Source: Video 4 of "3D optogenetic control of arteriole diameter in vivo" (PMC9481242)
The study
The authors express the red-shifted excitatory opsin ReaChR (tagged with mCitrine) in vascular mural cells (smooth muscle cells and pericytes) of PDGFRβ-Cre x floxed ReaChR mice. They stimulate the cells with light through a cranial window over visual cortex and image the vessels in vivo by two-photon microscopy.

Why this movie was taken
It belongs to the tests of lateral spatial precision of two-photon stimulation. A spatial light modulator focused six spots (about 200 mW in total, about 1040 nm) at the red arrow, three adjacent spots on each side of the vessel; each was scanned in a 12-µm spiral for 100 ms. The white arrow marks a branch of the same pial artery that is stimulated in the companion Video 5, not here. Single greyscale panel: Texas Red-dextran fills the vessel lumen (bright); the vessel wall is not shown separately. A brief dark flash marks the stimulation, because shutters block the detectors. Field 240 x 240 µm (about 1 µm per pixel); played at 4x real time; usual acquisition 3.75 frames per second; no printed clock. Anaesthesia is likely but not stated for this movie.

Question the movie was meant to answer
Does vessel diameter change after the light pulse and, if so, where, when and for how long?

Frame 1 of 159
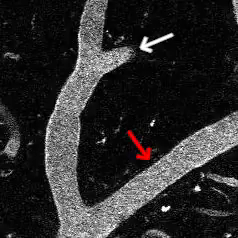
A pial artery on the surface of the mouse visual cortex divides at a fork into two large limbs, and it is at its resting calibre before any visible response. Texas Red-dextran marks the plasma, so the filled width reports the lumen. The wall around it is not shown: endothelium wrapped by rings of smooth muscle, the mural cells that in arteries set diameter, and so resistance to flow, by holding a partial, adjustable tone.

In these mice the mural cells should carry ReaChR. Light opens this cation channel and depolarises the cell; from other work, L-type calcium channels then admit calcium, which activates myosin light chain kinase and cross-bridge cycling (PMC9705771). Six spots flanking the limb at the red arrow will test whether constriction stays at the illuminated cells or spreads, perhaps through gap junctions, to the other limb and the side branch at the white arrow.

For now the targeted limb is open and evenly filled. It is about 27-28 µm across at the arrow and widens smoothly to about 31 µm farther from the fork, with no local pinch. The other limb is about 28 µm wide near both ends and swells to about 34 µm between them. The side branch ends abruptly, probably because it leaves the focal plane, so its apparent end is not evidence of closure. One frame cannot show whether resting tone is steady.

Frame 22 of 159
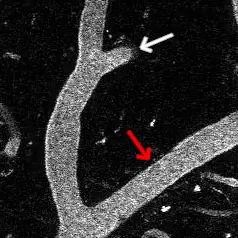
The pial artery holds a steady resting tone over this interval, about 2.8 s at the usual acquisition rate, because each acquired image fills two frames of the movie. Its smooth muscle appears to be balancing the outward push of blood pressure without a net change in force. The limb at the red arrow stays at 27-28 µm, with no progressive pinch, and varies by only about 0.3 µm. The other limb keeps its contours, and the side branch stays filled up to the point where it fades from focus. Slight shifts of the lumen edge, including near the fork, are no larger than the variation between neighbouring images, so they are not evidence of constriction.

No shutter flash is evident, so this is probably still the pre-stimulus baseline. The stability answers the question left open by the first frame: slow spontaneous vasomotion is not visibly altering calibre here, although a longer cycle could be missed. A later sustained narrowing would therefore stand out.

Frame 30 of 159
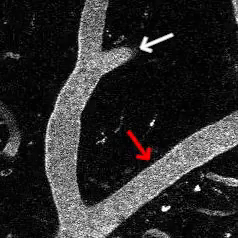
The pial artery is still holding its resting tone over about 1 s, and its smooth muscle shows no convincing contraction. The limb at the red arrow stays close to 28 µm wide. Its edge just beyond the arrow, away from the fork, looks slightly more scalloped, but the opposite wall makes no matching inward step and the lumen does not narrow there. Contracting muscle rings would be expected to draw in the lumen from both sides and hold it there. Small vessels nearby keep their positions but change their in-focus outlines a little, so edge noise or a slight depth shift is a simpler explanation than early constriction.

The other limb and the side branch keep their calibre, which argues against a shared change in tone. No shutter flash is evident, so this still belongs to the baseline.

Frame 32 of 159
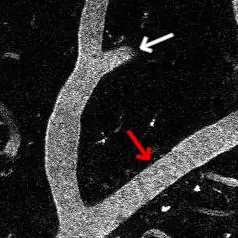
The pial artery is still at resting tone, and its smooth muscle has not visibly moved the wall between these two consecutive images, about 0.27 s apart. Both edges of the limb at the red arrow keep their course, with the lumen still about 28 µm across. The faint scalloping noted beyond the arrow has not grown into a pinch, which supports reading it as edge noise or a small depth shift and not early contraction.

The other limb is unchanged. The side branch looks a little more ragged where it leaves focus, but its base is as wide as before, so a small shift in depth explains this better than constriction. Neither image shows the shutter flash, and no acquired image lies between them, so the light pulse has not yet come and this is still baseline.

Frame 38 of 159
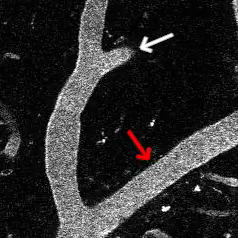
The smooth muscle of the targeted limb is still holding its resting tone; no contraction has begun. Over about 0.8 s the lumen at the red arrow stays at 27-28 µm, and the slight change in its outline is no larger than the 0.3 µm scatter between baseline images. Neither wall moves inward, and the neighbouring vessels keep their places, so tissue movement is not hiding a response.

The other limb and the side branch also keep their calibre, apart from drifts of a fraction of a micrometre. The artery therefore remains in balance between muscle tension and blood pressure. No shutter flash has appeared, so nothing in the movie yet calls for a ReaChR response, and these images add to the baseline.

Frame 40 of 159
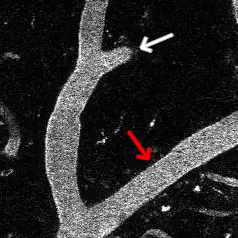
The targeted smooth muscle is still at resting tone in the last image before any sign of the light pulse. Compared with the image 0.27 s earlier, the lumen at the red arrow measures about 27 µm, perhaps a few tenths of a micrometre less, which is within the scatter of the baseline. The two walls show no clear inward step, and the small vessels beside the limb have not moved.

The limb is naturally a little narrower at the arrow than farther from the fork, and the faint bend between the two stretches was present from the start, so it does not mark a boundary between contracting and resting muscle. The other limb and the base of the side branch keep their width. The baseline now covers about 5 s with no progressive change in tone, a firm reference for judging what follows.

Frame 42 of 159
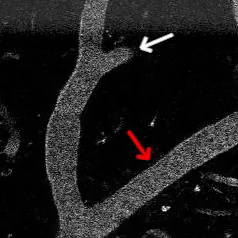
The light pulse is reaching the mural cells about now. The whole field dims together and a band of raised background crosses one edge, as expected when the shutters cut across an image; plasma dye could not drain from every vessel at once. ReaChR channels in the smooth muscle at the red arrow should therefore be opening and depolarising the cells, though neither voltage nor calcium is visible here.

The wall has barely responded, if at all. The lumen at the arrow measures about 26 µm, roughly 1 µm less than in the image before, while most of the other limb changes by no more than about 0.3 µm. That could be the very first shortening late in this image, but edges are noisier in the dimmed field and one image is not enough to tell.

The side branch holds its outline. With a steady baseline of 27-28 µm before the pulse, a response should now be easy to recognise.

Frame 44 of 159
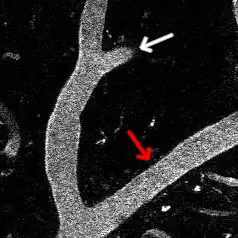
The targeted smooth muscle has begun to shorten. About 0.3 s after the flash the lumen at the red arrow measures about 26 µm against 27-28 µm at rest, and both walls sit roughly 0.6-0.9 µm further in, from a little on the fork side of the arrow to about 50 µm beyond it. The step is small, but it affects both sides of one limb and exceeds the baseline scatter. The dye signal has returned almost to full strength in all vessels together, which confirms that the dimming came from the shutters and not from a change in blood flow.

The 100 ms light pulse should now be over. From other work, ReaChR currents decay with a time constant of about 0.2 s after two-photon stimulation (PMC5067533), so depolarisation and calcium entry may still be continuing, although neither is visible here.

Most of the other limb is unchanged and the side branch shows no clear narrowing, so at this early stage the movement is confined to the targeted limb.

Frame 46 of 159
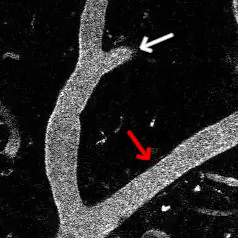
The targeted smooth muscle is shortening quickly, about 0.5 s after the flash. The lumen at the red arrow has fallen to about 24.5 µm, some 11% below rest, and both walls have moved inward by 1.3-1.7 µm. The narrowing already reaches from about 20 µm on the fork side of the arrow to about 50 µm beyond it, so a stretch of neighbouring muscle rings contracts together. Nearby small vessels keep their positions, so a tissue shift does not explain it.

Movement of both walls is what circular muscle should produce, and the short delay after the pulse fits ReaChR-driven depolarisation followed by calcium entry and myosin activation, none of which is visible here.

Most of the other limb and the base of the side branch keep their calibre, so the constriction is local to the targeted limb. Its lumen remains wide open, but the resistance of this stretch must already be rising.

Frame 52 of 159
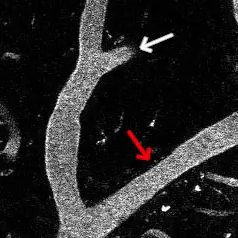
The smooth muscle rings of the stimulated stretch are now clearly contracting together. Over about 0.8 s, ending 1.3 s after the flash, the lumen at the red arrow falls from about 24.5 to 22.4 µm, nearly 20% below rest. Both walls have moved in by about 2.5 µm, leaving a thin dark gap beside faint perivascular signal opposite the arrow. On the arrow side a soft shoulder becomes more obvious, partly because the limb was already wider beyond it.

The contraction is not confined to the arrow: 40-50 µm farther from the fork the lumen has dropped from about 31 to 27 µm, while near the fork it changes by only about 1 µm. The narrowing speed is already falling off, as expected if a brief calcium rise is activating myosin and force is approaching its peak; calcium itself is not visible.

The other limb keeps its shape, its wide middle is unchanged, and its ends differ from baseline by less than about 1 µm, no more than slow drift could give. The side branch shows no clear narrowing.

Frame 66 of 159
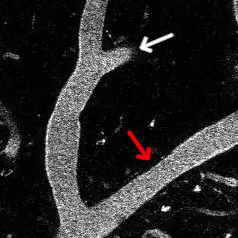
The targeted smooth muscle reaches its strongest contraction in this interval and then starts to relax. The lumen at the red arrow narrows to about 21.6 µm, roughly 21% below rest, at 2.1-2.4 s after the flash, and has reopened to about 22.6 µm by the end, 3.2 s after it. Both walls move symmetrically, by about 3 µm each at the peak. If the lumen stays round, local resistance per unit length would more than double, since it rises with the inverse fourth power of the radius.

The stretch 40-50 µm farther from the fork turns first: it narrows early, then widens from about 27 to 29 µm while the arrow region is still near its tightest. That makes the shoulder beyond the arrow sharpest in the middle of the interval. Muscle activation therefore probably differs along the limb, with force fading earlier at its margin.

Tissue movement would not hold one segment narrow while its small neighbours stay put. The wide middle of the other limb is unchanged and its ends narrow by less than about 1 µm, so any current spreading through gap junctions has little mechanical effect there.

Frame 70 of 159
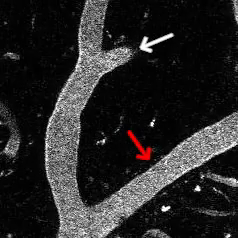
The targeted smooth muscle is relaxing quickly. In about half a second, ending 3.7 s after the flash, blood pressure pushes the lumen at the red arrow back out from about 22.6 to 24.4 µm, as both walls retreat together. Recovery is further on away from the fork: just beyond the arrow the lumen widens from about 23.6 to 26 µm, and farther along it is within about 1-1.5 µm of rest. The shoulder on the arrow side softens as a result.

This fits myosin phosphatase outpacing the kinase as calcium falls and cross-bridges detach, though a lumen dye cannot show those steps. ReaChR channels have probably long closed, so the contraction has outlasted both the 100 ms pulse and the channel current by seconds.

The other limb keeps its contours and the base of the side branch stays wide. The ragged tip at the white arrow changes only where it leaves focus.

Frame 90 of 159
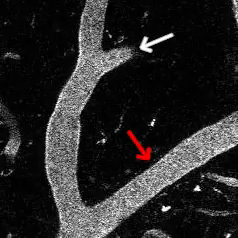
The targeted smooth muscle completes most of its relaxation, at different rates along the limb. Over about 2.7 s, ending 6.4 s after the flash, the lumen at the red arrow widens from about 24.4 to 26 µm. Just beyond the arrow it is back to its resting width within the first half second or so of the interval. Just on the fork side it lags, still about 2 µm under rest at the end. The shoulder on the arrow side flattens, and nearby small vessels keep their places, which argues against tissue movement.

Recovery of the segment that narrowed favours a reversible ReaChR-driven contraction over damage by the laser, and no dye leaks from the vessel. The slow remainder at and beside the arrow may mark the cells that were activated most strongly, where calcium or myosin phosphorylation takes longer to fall; neither is visible.

The other limb and the base of the side branch show no delayed constriction beyond drifts of less than about 1 µm.

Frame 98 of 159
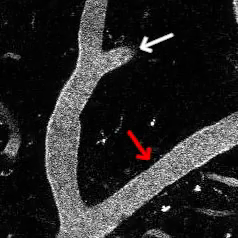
The targeted smooth muscle is close to resting tone but keeps a small residual contraction. Over about 1 s, ending 7.5 s after the flash, the lumen at the red arrow stays near 26 µm, about 1 µm under its pre-flash width, and the fork-side neighbour is still 1-2 µm narrow. Just beyond the arrow the lumen has fully recovered. The arrow-side wall runs almost smoothly into the limb farther from the fork, and the tissue does not shift noticeably.

The fast phase of relaxation is therefore over and a slow tail remains, probably in the muscle rings that contracted most. It may reflect a slow fall of myosin phosphorylation, which is not visible. The constriction does not return, so one pulse has so far produced one transient contraction.

The other limb and the base of the side branch remain wide, still with no sign of conducted constriction; the branch's blunter tip changes only where it leaves focus.

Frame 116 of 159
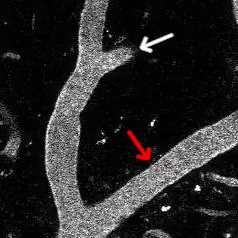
The targeted smooth muscle finishes its slow relaxation. Over about 2.4 s, ending 9.9 s after the flash, the lumen at the red arrow widens gradually from about 26 to 27 µm, within about half a micrometre of rest, and the lagging stretch on the fork side recovers to about 1 µm short of rest. No second contraction appears.

Beyond the arrow the limb becomes slightly wider than before the flash, by about 1 µm. That could be a small relaxation below the original tone, a spontaneous change in tone, or a slight depth shift; it is too small to call a rebound dilation.

Channels have probably long closed, and calcium and myosin activity are probably returning to the level that balances blood pressure, though neither is visible. The other limb and the base of the side branch keep their calibre to within about 1 µm. Even this late, no slower conducted constriction has become visible there.

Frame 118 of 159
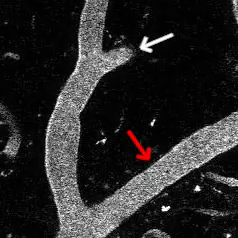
The targeted smooth muscle keeps its near-resting tone between these two consecutive images, about 10 s after the flash, and the wall makes no convincing movement. The lumen at the red arrow stays at about 27 µm. The arrow-side edge follows a slightly smoother line, but the step does not exceed the variation between neighbouring images.

The slow recovery has therefore levelled off close to the pre-flash width. Muscle force and blood pressure appear balanced again, as expected if calcium and myosin activity have fallen back to their tonic level, though neither is visible here. A residual contraction of up to about a micrometre on the fork side of the arrow cannot be excluded.

The other limb and the base of the side branch hold their calibre, so there is still no sign of a late, spreading constriction.

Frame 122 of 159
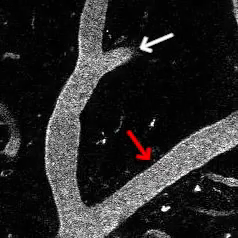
The targeted smooth muscle is still balanced against blood pressure near its resting tone over about half a second, ending roughly 10.7 s after the flash, with no second contraction or further relaxation. The lumen at the red arrow stays at about 27 µm. The arrow-side wall runs smoothly into its gentle outward curve farther from the fork, where the limb remains about 1 µm wider than before the pulse.

That stability fits calcium and myosin activity having returned close to their tonic level, though neither is visible. The other limb and the base of the side branch hold their calibre. The branch's tip looks a little longer and fades more gradually where it leaves focus, which suggests a small depth shift and not dilation. There is still no sign of a spreading response.

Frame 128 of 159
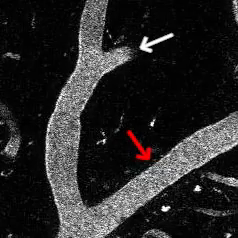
The whole artery narrows very slightly and then steadies over this 0.8 s, ending about 11.5 s after the flash. At the red arrow the lumen dips from about 27 to 26.5 µm midway and is near 27 µm again at the end. Both ends of the other limb and the base of the side branch slim at about the same moment by roughly 0.5-1 µm.

Because segments far from the light change together, a second local ReaChR contraction is unlikely. A small shared change in tone or blood pressure could do this, as could a slight depth shift of the tissue, since the small vessels hold their places sideways to within about half a micrometre.

The change is only a few percent, so it does not alter the picture of one transient response that has ended, with calcium and myosin activity probably back near their tonic level. No delayed constriction is specific to the other limb or to the branch.

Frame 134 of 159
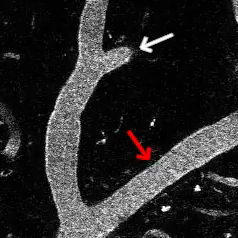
The artery recovers from the slight shared narrowing and widens a little as a whole over this 0.8 s, ending about 12.3 s after the flash. The lumen at the red arrow is near 27 µm, close to its resting width, while the limb beyond it, the ends of the other limb and the base of the side branch each gain about 0.5-1.5 µm. Widening in several segments at once points to a small shared fall in tone, a pressure change or a depth shift, not to anything local at the stimulated site.

No second contraction appears, and the arrow-side wall still runs smoothly into the wider stretch farther from the fork. The continued balance between wall tension and blood pressure adds to the evidence that the ReaChR response ended with the earlier recovery. The branch's tip looks blunter only where it leaves focus, which is not evidence of a late conducted constriction.

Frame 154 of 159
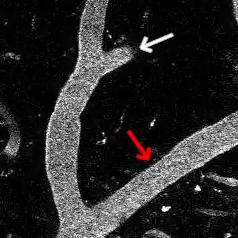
The smooth muscle of the artery first relaxes a little further and then regains slight tone, over about 2.7 s ending 14.9 s after the flash. Midway the targeted limb is near 27.5 µm at the red arrow, fully back to its resting width, and the limb beyond it, the ends of the other limb and the side branch are up to 1-1.5 µm wider than at baseline. All then settle back.

At the arrow the return goes slightly past rest, to about 26.4 µm. There the arrow-side wall regains a faint hollow, with a soft shoulder farther from the fork. The opposite wall hardly matches it, and the step is about 1 µm, so this is not a convincing second contraction. A small spontaneous rise in tone or a depth shift could produce it; renewed ReaChR activation is unlikely without another flash.

Shared drifts of this size probably reflect slow vasomotion, small pressure changes or focus. No late conducted constriction is visible in the other limb or the side branch.

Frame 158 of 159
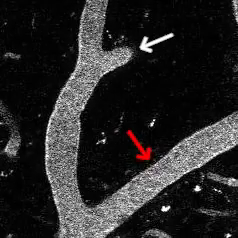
The targeted smooth muscle ends the movie near its resting tone, about 15.5 s after the flash, with no convincing change over this last half second. The lumen at the red arrow is about 26 µm, roughly 1 µm under its pre-flash width. The faint hollow on its arrow side has hardly deepened and the opposite wall has not moved in to match it, so a second contraction looks unlikely.

Over the whole movie, one pulse was followed by one clear, transient constriction. It was visible within 0.3-0.5 s, was deepest near 2.1-2.4 s at about 21% below rest, and had half reversed by 3.7 s. The limb beyond the arrow was back to rest by about 4.5 s, while the arrow region needed about 10 s. This is expected if ReaChR-driven calcium entry briefly raised myosin force.

The other limb and the side branch's base never narrowed by more than about a micrometre in step with the response, so any electrical spread was too weak to constrict them distinctly.

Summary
Arterial smooth muscle sets lumen width by balancing its tone against blood pressure. In these mice, light should open ReaChR and depolarise mural cells; from other work, calcium entry then activates myosin (PMC9705771). The dye shows only the resulting wall movement.

The targeted pial limb was steady at 27-28 µm at the red arrow until the flash (frame 42, about 5.5 s, at 3.75 images per second with each image stored twice). Both walls had moved in by 0.3 s. The lumen reached 24.5 µm by 0.5 s and 22.4 µm by 1.3 s, and was narrowest, about 21.6 µm or 21% below rest, at 2.1-2.4 s. The tightened stretch was about 70 µm long, mostly beyond the arrow, away from the fork. It reopened quickly, to 24.4 µm by 3.7 s, probably as calcium fell and myosin was switched off. The far part was back to rest by about 4.5 s, and the arrow region reached 27 µm only by about 10 s. The artery stayed open, with no dye leak.

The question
Largely answered. Diameter falls after the pulse, along the targeted limb. Narrowing starts in frames 42-46, is deepest in frames 58-60, is half reversed by frame 70, and is nearly complete in recovery by frame 116. The constriction stays deeper than half its peak for about 3 s, with a tail of up to 10 s. No second response appears.

The other limb's wide middle did not change. Its ends narrowed by at most about 1 µm (2-4%), as much as slow drifts at other times, and the side branch showed no distinct response. In the companion recording, where the branch was stimulated, the branch narrowed by about 2 µm and this limb did not change over the next few seconds, so both responses were local. An opsin-negative control vessel given about 200 mW kept its width to within about 1%, which argues that the opsin, not heating, caused the constriction.

What remains open is whether a weak conducted signal reached the other limb, because 2-3% is close to drift. This is one trial, the side branch leaves focus, and absolute times rest on the usual acquisition rate.

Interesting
1. The constriction was about 70 µm long at half depth, longer than the roughly 36 µm that three adjacent 12-µm spirals would cover, and reached about 50 µm beyond the arrow but only about 20 µm toward the fork. Electrical spread through gap junctions could recruit nearby rings, or the spots may have lain off-centre, or light may have spread along the wall. Confidence is high for the extent and low for the cause. Calcium imaging in smooth muscle with known spot positions, with and without gap-junction block, would separate these.

2. Relaxation was uneven. The stretch beyond the arrow recovered within about 4.5 s, while the arrow region and its fork-side neighbour kept a 1-2 µm residue for several seconds more. The most strongly activated cells may clear calcium or lose myosin phosphorylation more slowly. Confidence is moderate for the pattern and low for the cause. A calcium indicator imaged at graded light powers would test it.

3. The other limb is swollen to about 34 µm in its middle, beside a notch, throughout this movie. In the companion recording of the same field it is an even 20-21 µm wide and the bulge is gone, while the targeted limb is about 21-22 µm. The bulge is therefore probably a state of low regional tone and not a fixed wall structure, although a focus difference could contribute. Repeated imaging with a vasodilator and a vasoconstrictor should show whether the bulge comes and goes with tone.

